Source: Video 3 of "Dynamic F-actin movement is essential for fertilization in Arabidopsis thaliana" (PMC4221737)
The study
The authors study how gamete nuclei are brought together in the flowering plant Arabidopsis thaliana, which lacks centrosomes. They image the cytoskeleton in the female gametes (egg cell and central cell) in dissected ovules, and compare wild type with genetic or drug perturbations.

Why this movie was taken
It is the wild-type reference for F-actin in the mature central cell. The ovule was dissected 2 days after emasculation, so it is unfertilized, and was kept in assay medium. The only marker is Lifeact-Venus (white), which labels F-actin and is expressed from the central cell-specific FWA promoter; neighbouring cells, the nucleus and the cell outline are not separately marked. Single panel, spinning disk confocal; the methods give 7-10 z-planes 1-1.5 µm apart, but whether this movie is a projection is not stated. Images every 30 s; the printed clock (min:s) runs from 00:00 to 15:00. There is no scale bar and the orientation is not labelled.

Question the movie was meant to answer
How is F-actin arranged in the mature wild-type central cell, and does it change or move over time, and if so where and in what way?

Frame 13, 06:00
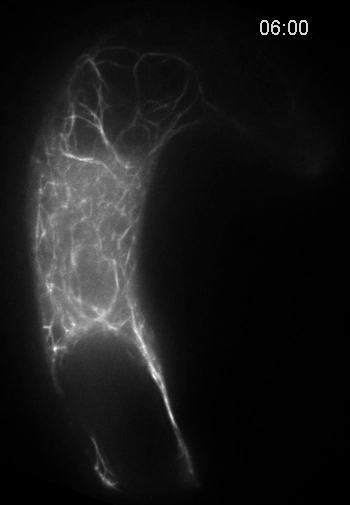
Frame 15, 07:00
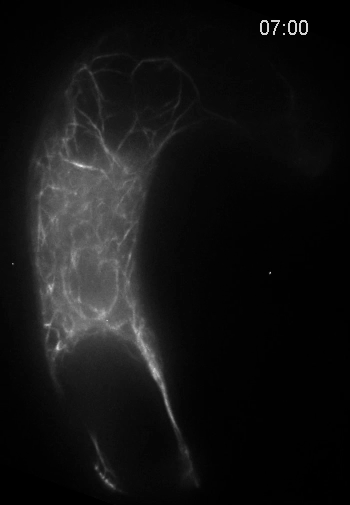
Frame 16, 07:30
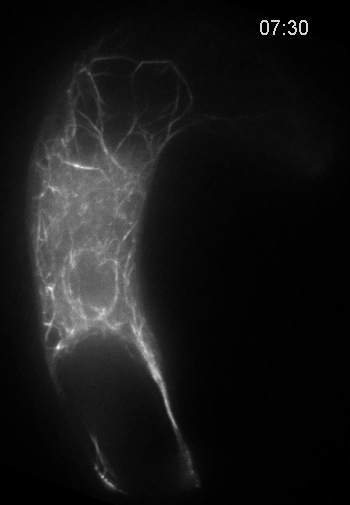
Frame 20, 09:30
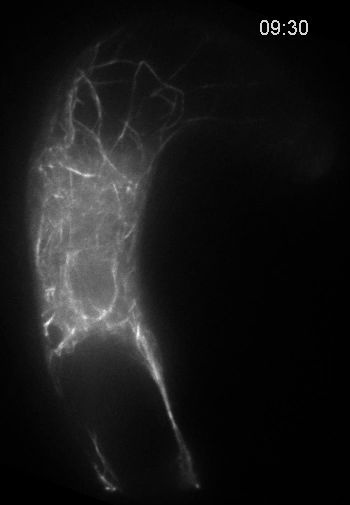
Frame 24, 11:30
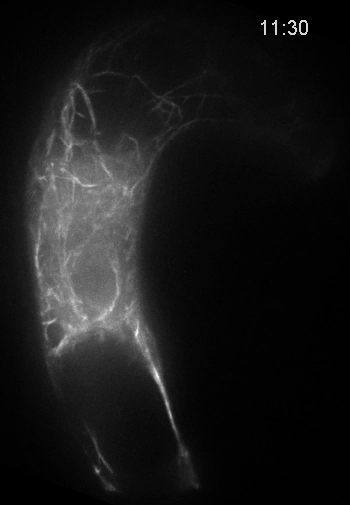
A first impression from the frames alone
F-actin moves inward through a diffuse cytoplasmic zone whose edge stays in place. At 05:00-05:30 the bright crosswise bundle lies at the chalazal limit of the diffuse Lifeact signal, with darker vacuolated space just beyond it. By 10:30-12:30 the bundle lies clearly inside the diffuse zone. Haze now fills the space chalazal to it, first near the inner curve and then across more of the width, while the edge of the zone is roughly where it was. The bundle has therefore crossed the zone instead of being carried with it. Inference: the cables slide or turn over relative to the cytosol, or cytosol returns chalazally as actin moves inward. Bulk streaming of the whole cytoplasm would predict that the edge moves too. Focus change or display rescaling could add haze. The notes track filaments but do not use this internal reference.

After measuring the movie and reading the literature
Actin cables outrun the edge of a haze
In two large female cells from Arabidopsis ovules, actin cables moving toward the nucleus overtook the edge of a diffuse glow, which crept inward more slowly and stood almost still for only part of the time.

The movie cannot show whether cytosol moves: it has no cytosol marker, no tonoplast marker and no depth information, and there is no second wild-type cell to compare. What it can show is whether actin cables and the edge of the diffuse Lifeact zone travel together.

They do not. In the one wild-type cell, 4 of 4 cables that I selected overtake the edge. The bright bundle sits at the edge near 05:00 and well inside the zone by 12:30. It moves at 4.5-4.8 pixels per minute, about 0.6 µm per minute by my estimate, while the edge moves 0.11±0.12 in frames 11-27. Three other tracks move 4.4-4.9 against 0.2-1.3. A zone carried rigidly at cable speed would have taken the measured edge from 140 to 214 px; it went only to 156.

Two parts of the first reading must be narrowed. The edge is not fixed. The chosen window is its quietest: I fit 1.9 pixels per minute in frames 1-10, a third of bundle speed, and 3.2 in frames 27-31, from the series in a check. A haze peak also travels beside the bundle, either its own blur or cytoplasm carried along. And haze does not fill in behind the bundle: at fixed places, corrected for display brightness, it is level or falls. No return flow is needed.

In the constitutively active ROP8 cell, 1 of 2 cables clearly passes the edge (6.8 against 1.5 pixels per minute); the other hardly outruns it (5.6 against 4.1). In dominant-negative ROP8, BDM and NEM cells the cables hardly move, so these movies do not test slip. They do show that the edge measure drifts by up to about 1.5 pixels per minute without flow.

The best account is that peripheral cables slide or turn over inward faster than a cytoplasmic mass bounded by the vacuole, with some drag possible. The identity of the edge, the content of the haze and the mechanism are inferred. A cable may also pass in front of the haze, not through it, and circulating cytosol would leave the outline in place.

The source paper, the nearest work opened, reports, plots and perturbs the cable flow. In the parts read it does not compare cables with the diffuse zone. That comparison, in two cells, is all that is left as new. Cables flow relative to diffusing components in a fission yeast model, whereas in frog egg extract actin and a soluble dye move together. A free cytosolic marker with a tonoplast marker would decide.

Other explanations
Probabilities are for a contribution and overlap.
1) Whole zone moves as one plug with the cables: about 3%. Synthetic plug 140 to 214 px, observed 140 to 156.
2) Partial drag of the zone by the cables: about 40%. For: edge speed in frames 1-10 and 27-31 and the travelling haze peak. Against: the near-still edge in frames 11-27 while the bundle keeps moving; still-cable movies show edge drift without flow.
3) Circulating cytosol with return flow in depth: about 25%. Only 2-5% of patches move outward in WT (19% inside the CA-ROP8 zone), but only actin is labelled.
4) Projection overlap, cable in front of deeper haze: about 50%. 7-10 planes, no z information in the movie.
5) Haze is largely unresolved filaments: about 15%. Not separable with Lifeact alone.
6) Focus or display change makes the effect: about 5%. The edge blurs during the crossing and raw haze brightens, but cable tracks are steady and normalised haze does not rise.
7) Cytosol returns chalazally: no positive evidence; haze beyond the bundle is flat or falling.

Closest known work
Nearest: PMC4221737 (source, passages opened): same inward, ROP8- and myosin-dependent cable flow. Left as new: only the comparison of cable speed with the edge of the diffuse zone, in two cells.
PMC6491811 (passages opened): review of the inward flow, cites rice actin convergence; no cable-versus-cytosol comparison in the passages.
PMC8652256 (passages opened): Agave central cell cables, fixed tissue; no relative motion.
PMC5320560 (passages opened): sperm nuclei at about 2.5-3 µm/min in tobacco and maize; reports myosin not driving; no cable tracking against cytosol in the passages.
PMC2605553 (passages opened): fission yeast cables flow retrogradely while soluble components diffuse; a model, different cell.
PMC7759381 (passages opened): in frog egg extract F-actin, organelles and soluble dye move together, the opposite outcome, with the marker missing here.
PMC4591342 (search abstract only): cytosol tracer in tobacco leaf streams at 0.6-1.5 µm/s.
Ali et al. 2020 and Ohnishi & Okamoto 2017 were not found by search and not read; they may hold the comparison.

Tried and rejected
Haze filling in behind the bundle: rejected by normalised fixed windows. A fixed edge for the whole movie: rejected, it moves early and late. The arrested movies as proof of slip: withdrawn, since nothing moves there. Stage drift: too small. First haze estimate by grey opening followed filaments and jumped; replaced by a local percentile. Insensitive detector: rejected by the synthetic shift, which was tested on WT frame 1 only. Cable slowing at the edge: 5.7 px/min early, 4.5-4.8 later, no stop.

